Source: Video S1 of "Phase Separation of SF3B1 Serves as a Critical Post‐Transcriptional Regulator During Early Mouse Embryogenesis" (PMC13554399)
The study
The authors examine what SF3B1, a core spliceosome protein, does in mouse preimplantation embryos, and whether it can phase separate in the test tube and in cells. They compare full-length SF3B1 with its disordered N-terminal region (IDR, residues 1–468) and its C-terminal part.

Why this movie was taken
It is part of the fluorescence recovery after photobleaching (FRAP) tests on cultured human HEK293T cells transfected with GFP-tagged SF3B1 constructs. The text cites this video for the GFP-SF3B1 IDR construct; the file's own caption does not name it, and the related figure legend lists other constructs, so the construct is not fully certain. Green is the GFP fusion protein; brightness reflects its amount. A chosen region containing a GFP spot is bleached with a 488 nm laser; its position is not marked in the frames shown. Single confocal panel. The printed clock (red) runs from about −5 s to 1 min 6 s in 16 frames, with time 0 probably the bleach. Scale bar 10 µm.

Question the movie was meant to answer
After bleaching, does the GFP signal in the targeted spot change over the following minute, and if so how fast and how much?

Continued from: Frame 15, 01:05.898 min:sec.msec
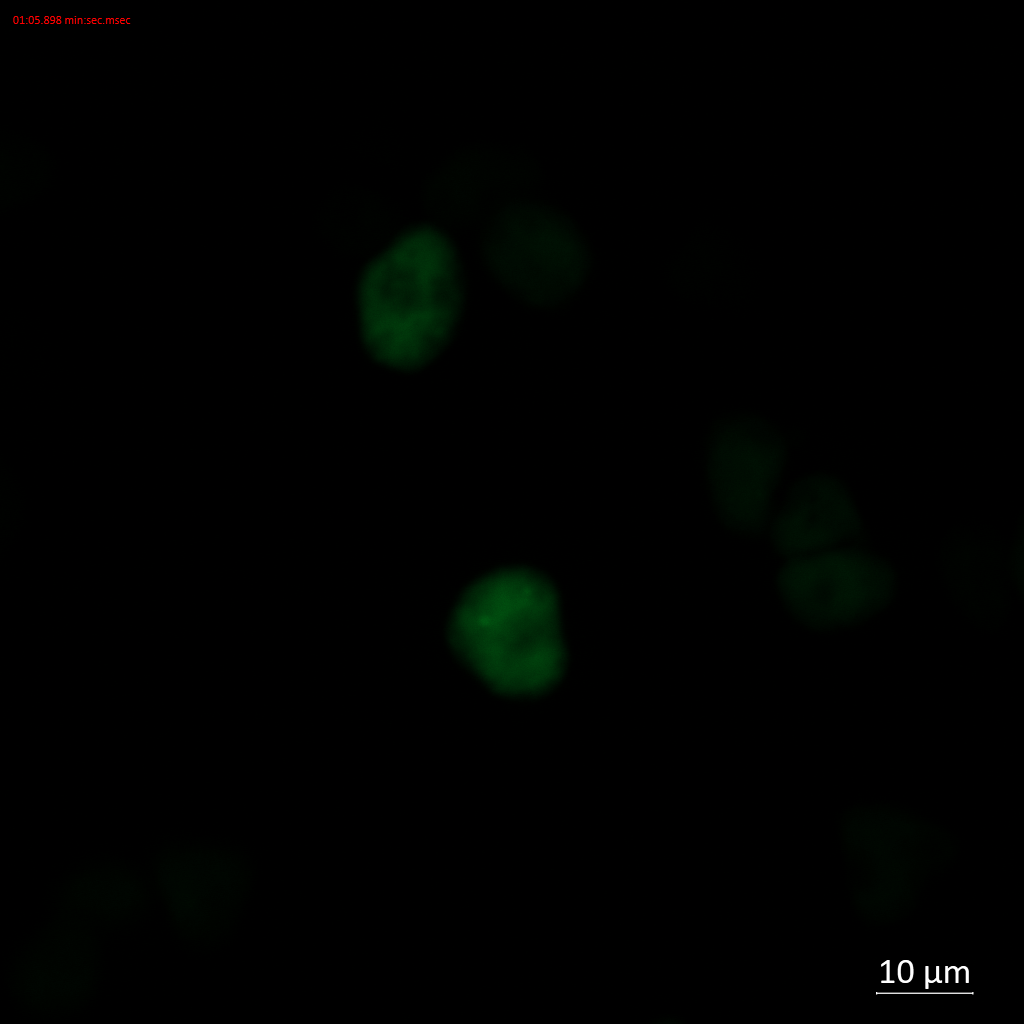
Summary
SF3B1 is a core U2 snRNP protein, and its disordered N-terminal region can make weak multivalent contacts. These HEK293T cells keep the GFP fusion, probably that region, in their nuclei. Most of it is spread through the nucleoplasm and is dimmer in probable nucleoli. One strongly expressing nucleus also gathers some into two foci, which could be condensates, speckle-associated sites or overexpression aggregates.

Around the probable bleach (−5 to 5 s), the larger focus lost nearly a fifth of its contrast, and the smaller slid about 1.4 µm. No focus went dark. The larger focus was faintest at 10 s, regained its starting peak contrast by 20 s while narrowing, then held close to that level until about 1 min. It dimmed by about a quarter at 1:06 and largely rebounded at 1:11, jostling throughout in steps of roughly 0.2–0.8 µm. The smaller focus almost vanished at 35 s, returned to the same place by 40 s, then moved about 1 µm inward and stayed faint. The foci never fused. The nucleus slowly shifted and changed outline by a few tenths of a micrometre, and every nucleus faded by about 1% per frame under imaging light.

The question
Only slightly, and not in a way that proves exchange. Assuming the larger focus was the target, and allowing for the imaging fade, its excess over the nucleoplasm fell by about a fifth by 10 s, and its peak was back by 20 s. Its excess over the whole spot did not rise clearly, because the focus narrowed as its peak returned. The deficit also deepened for 10 s, unlike a single bleach at time 0, and an equally deep dip at 1:06, when no bleach is expected, reversed in one frame. Movement in depth could therefore explain the early dip; a weak bleach with exchange over 10–20 s, or a deeper one mostly refilled before the first image, is not excluded. No reliable half-time or mobile fraction follows. The smaller focus's return at 40 s is not recovery, because it was visible earlier, after the probable bleach. The bleached region's position and a trace following the focus in 3D are needed.

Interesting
1. The larger focus wanders up to about 0.8 µm but ends within half a micrometre of its starting place. It may be confined between chromatin domains or loosely tethered. In other nuclei, injected beads and vimentin bodies mostly show obstructed movement along chromatin-poor tracks [PMC535927]. Confidence is moderate, because the movie is short and shows a single plane. Tracking foci in fast 3D alongside labelled chromatin, before and after chromatin compaction, would test this.

2. The smaller focus nearly disappears and then reappears within about 0.2 µm of the same place. It probably leaves the optical section, though dissolving and re-forming at a preferred site is possible. Confidence in the fading is fairly high, but in its cause only moderate. Rapid z-stacks would separate the two.

3. Of the two strongly expressing nuclei, only the brighter one, by about 30%, shows clear foci. A concentration threshold would fit, but local partners or cell state may matter too. Confidence is low, with two nuclei and one plane. Relating foci to calibrated GFP concentration in many whole nuclei, with speckle and cell-cycle markers, would test it.

